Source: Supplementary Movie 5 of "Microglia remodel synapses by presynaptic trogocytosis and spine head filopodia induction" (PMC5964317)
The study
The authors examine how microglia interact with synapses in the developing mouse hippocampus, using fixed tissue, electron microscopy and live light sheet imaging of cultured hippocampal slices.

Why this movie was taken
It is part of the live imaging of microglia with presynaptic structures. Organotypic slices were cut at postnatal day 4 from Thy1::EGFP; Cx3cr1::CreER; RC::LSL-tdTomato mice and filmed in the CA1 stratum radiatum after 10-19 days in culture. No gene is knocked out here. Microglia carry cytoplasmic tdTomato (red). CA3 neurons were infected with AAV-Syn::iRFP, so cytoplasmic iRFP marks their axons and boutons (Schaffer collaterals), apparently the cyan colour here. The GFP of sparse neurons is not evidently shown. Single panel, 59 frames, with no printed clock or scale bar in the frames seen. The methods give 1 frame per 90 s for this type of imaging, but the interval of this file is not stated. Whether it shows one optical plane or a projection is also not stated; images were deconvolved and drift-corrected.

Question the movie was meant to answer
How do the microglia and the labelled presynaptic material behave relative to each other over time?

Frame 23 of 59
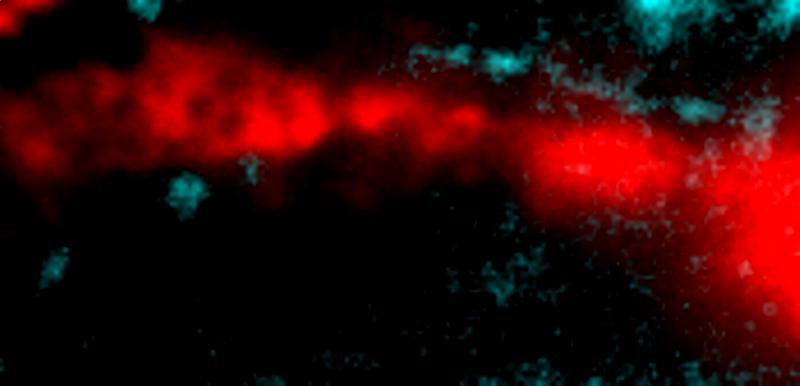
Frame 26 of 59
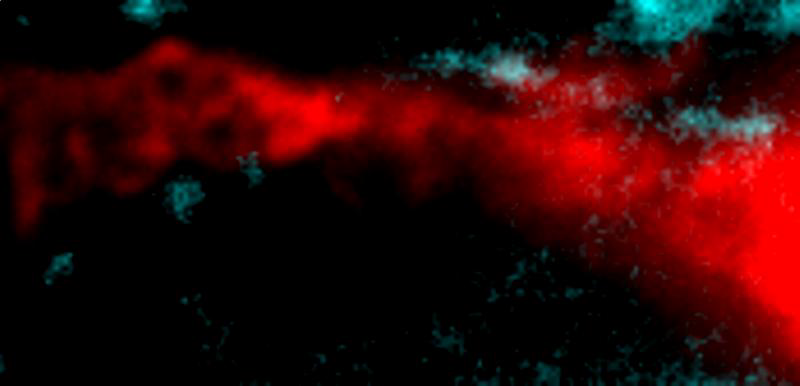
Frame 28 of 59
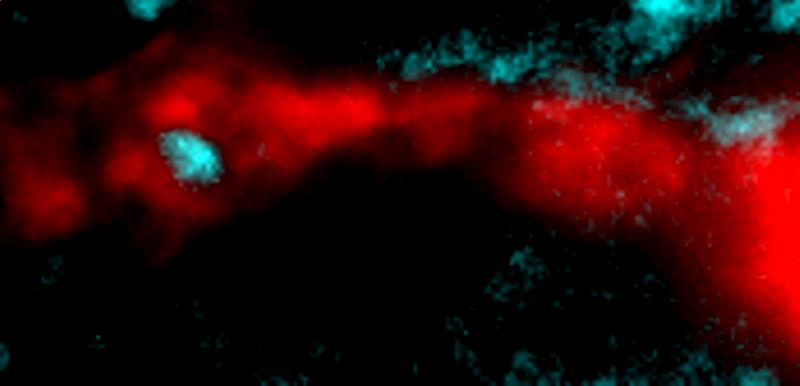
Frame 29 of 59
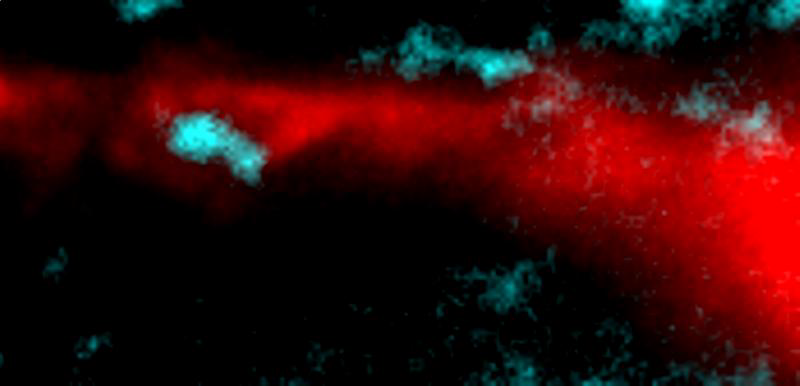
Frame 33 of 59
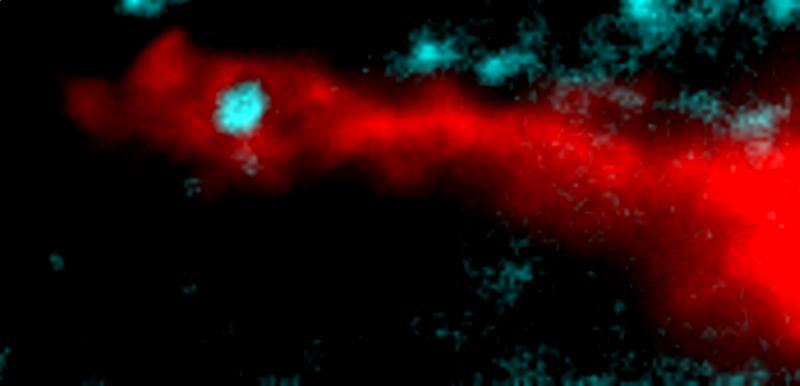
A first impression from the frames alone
A presynaptic body appears inside the microglial head within one frame interval, with no slow cup beforehand. Seen: at frame 27 the larger iRFP body lies just outside a dim, smooth head. At frame 28 its site is empty and a bright, rounded iRFP body sits about one width inward in a tdTomato-poor pocket with denser tdTomato around it. It stays enclosed and moves deeper through frame 32. The small neighbouring fragment almost vanishes at frame 28 but is visible again at frames 29-30 while the outer site stays empty, so a simple focus shift affecting both bodies does not explain the gap after frame 28. Known: microglia can take up presynaptic material, and complete capture is usually pictured as a progressive cup. Inference: a rapid pinch or pull follows a long series of failed probes (frames 2-26). The large signal rise in the same frame leaves open that cargo already inside the microglia came into focus.

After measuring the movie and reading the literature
Microglia swallow a synapse piece within one frame
Between two consecutive frames a glowing piece of nerve terminal stops being visible beside a brain immune cell and a bright piece appears inside it, which is the same single event, with the same speed, that the authors show in their Figure 4b.

Some tests could not be run: there is no z-stack, membrane label or faster recording, so identity of the two bodies and the manner of entry stay inferred. The claim covers one event in one cell.

Microglia are thought to trim developing synapses, and this movie is the paper's main live example. The first reader picked out the moment of uptake, and the pixels bear it out. At frame 27 the larger iRFP body lies outside the microglial head. One frame later a much brighter body lies about 39 px inward in a tdTomato-poor pocket. Signal in the head rises 43-fold; no other interval exceeds 3-fold. The outer site is empty in frames 28-33. At 28 the small fragment is gone too, as at frame 16, so a focus dip is possible there, but in all five frames 29-33 the fragment is visible while the outer site is not. Drift is small and distant signal steady.

Several measurements cut against a simple bite. iRFP rises ten-fold in one step. The outer site later exceeds its starting brightness, and outer plus inner signal then exceeds the original. Enclosure is weak on the lower side at 29, 30 and 32. The head also sweeps over the site in frame 28, and earlier coverage is clear only at frames 2-3, so 'rapid pinch or pull after failed probes' goes beyond the data.

Fig 4b helps: it is this event, and its insets show the bouton's own plane, bright at 0', then vacant at the star at 1.5' and 3' with iRFP displaced into the head. That argues against an inclusion coming into focus while the bouton stayed put. A body later reaches the soma end. I put real uptake at about 70%, and a second body entering the plane at about 20%.

The essential content is published. The paper reports engulfment often under 3 min, warns that events may finish within a 90 s frame, plots about four of eleven latencies (contact before uptake) at one frame, and describes cup-free sinking from electron microscopy. Movie 6 looks similar by eye, but tracking failed. Xenopus work supports axon trogocytosis in vivo. Macrophage cups can take 2-3 min and sinking entry is known, so a quick cup could be missed here. Left unremarked are the outer site's recovery and an apparent mismatch of later printed times in Fig 4b with frame count; neither can be settled from this file. The finding is sound and ordinary for this paper.

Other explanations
1) A second bouton or inclusion entered the plane while the outer bouton left it: about 20%. For: 10-fold rise, full return of the outer site, later total above the starting total, single-frame loss of both bodies at frame 16 shows the plane does fluctuate, several other puncta in the projected stack of Fig 4a. Against: Fig 4b insets at the bouton's own plane also lose it at 1.5-3' while the neighbour stays; authors say events were scored by following axons in 3D. 2) The bouton was wrapped and displaced, then returned: under 10%. For: outer site refills; lower-side enclosure weak at 29, 30, 32. Against: a body moves to the soma while the outer site is bright (frames 49-56). 3) Whole-image focus, drift, gain or duplicate frame: under 2%. 4) A quick cup missed: not excluded and compatible with real uptake; in macrophages Fc-receptor cups take 2-3 min and protrusions can roll over targets.

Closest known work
PMC5964317 (opened): the same event, cell and speed, with cup-free sinking proposed from EM; nothing essential is left as new. PMC7963485 (opened, passages): in vivo Xenopus microglial trogocytosis of retinal axons by gain of axonal fluorescence; same phenomenon, different system, no single-bouton one-frame event in the passages read. PMC7948798 (opened, passages): macrophages take up red cells by sinking or by cups and rolling protrusions; Fc-receptor cups 2-3 min; different cell and target, shows that fast or cup-free entry is known. PMC8191298 (abstract only): commentary on it.

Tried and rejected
Drift, duplicate frame, global brightness change: rejected. Overlay as sole cause of the dark pocket: rejected. Chance fluctuation of the inner signal: rejected, 43-fold against at most 3-fold rises elsewhere. Shared focus dip: rejected for 29-33, not for 28 itself. Failed-probe series through frame 26: only partly seen. Intensity conservation: fails, cannot prove identity. Automatic tracking in Movie 6: failed, so the repeat is visual only.

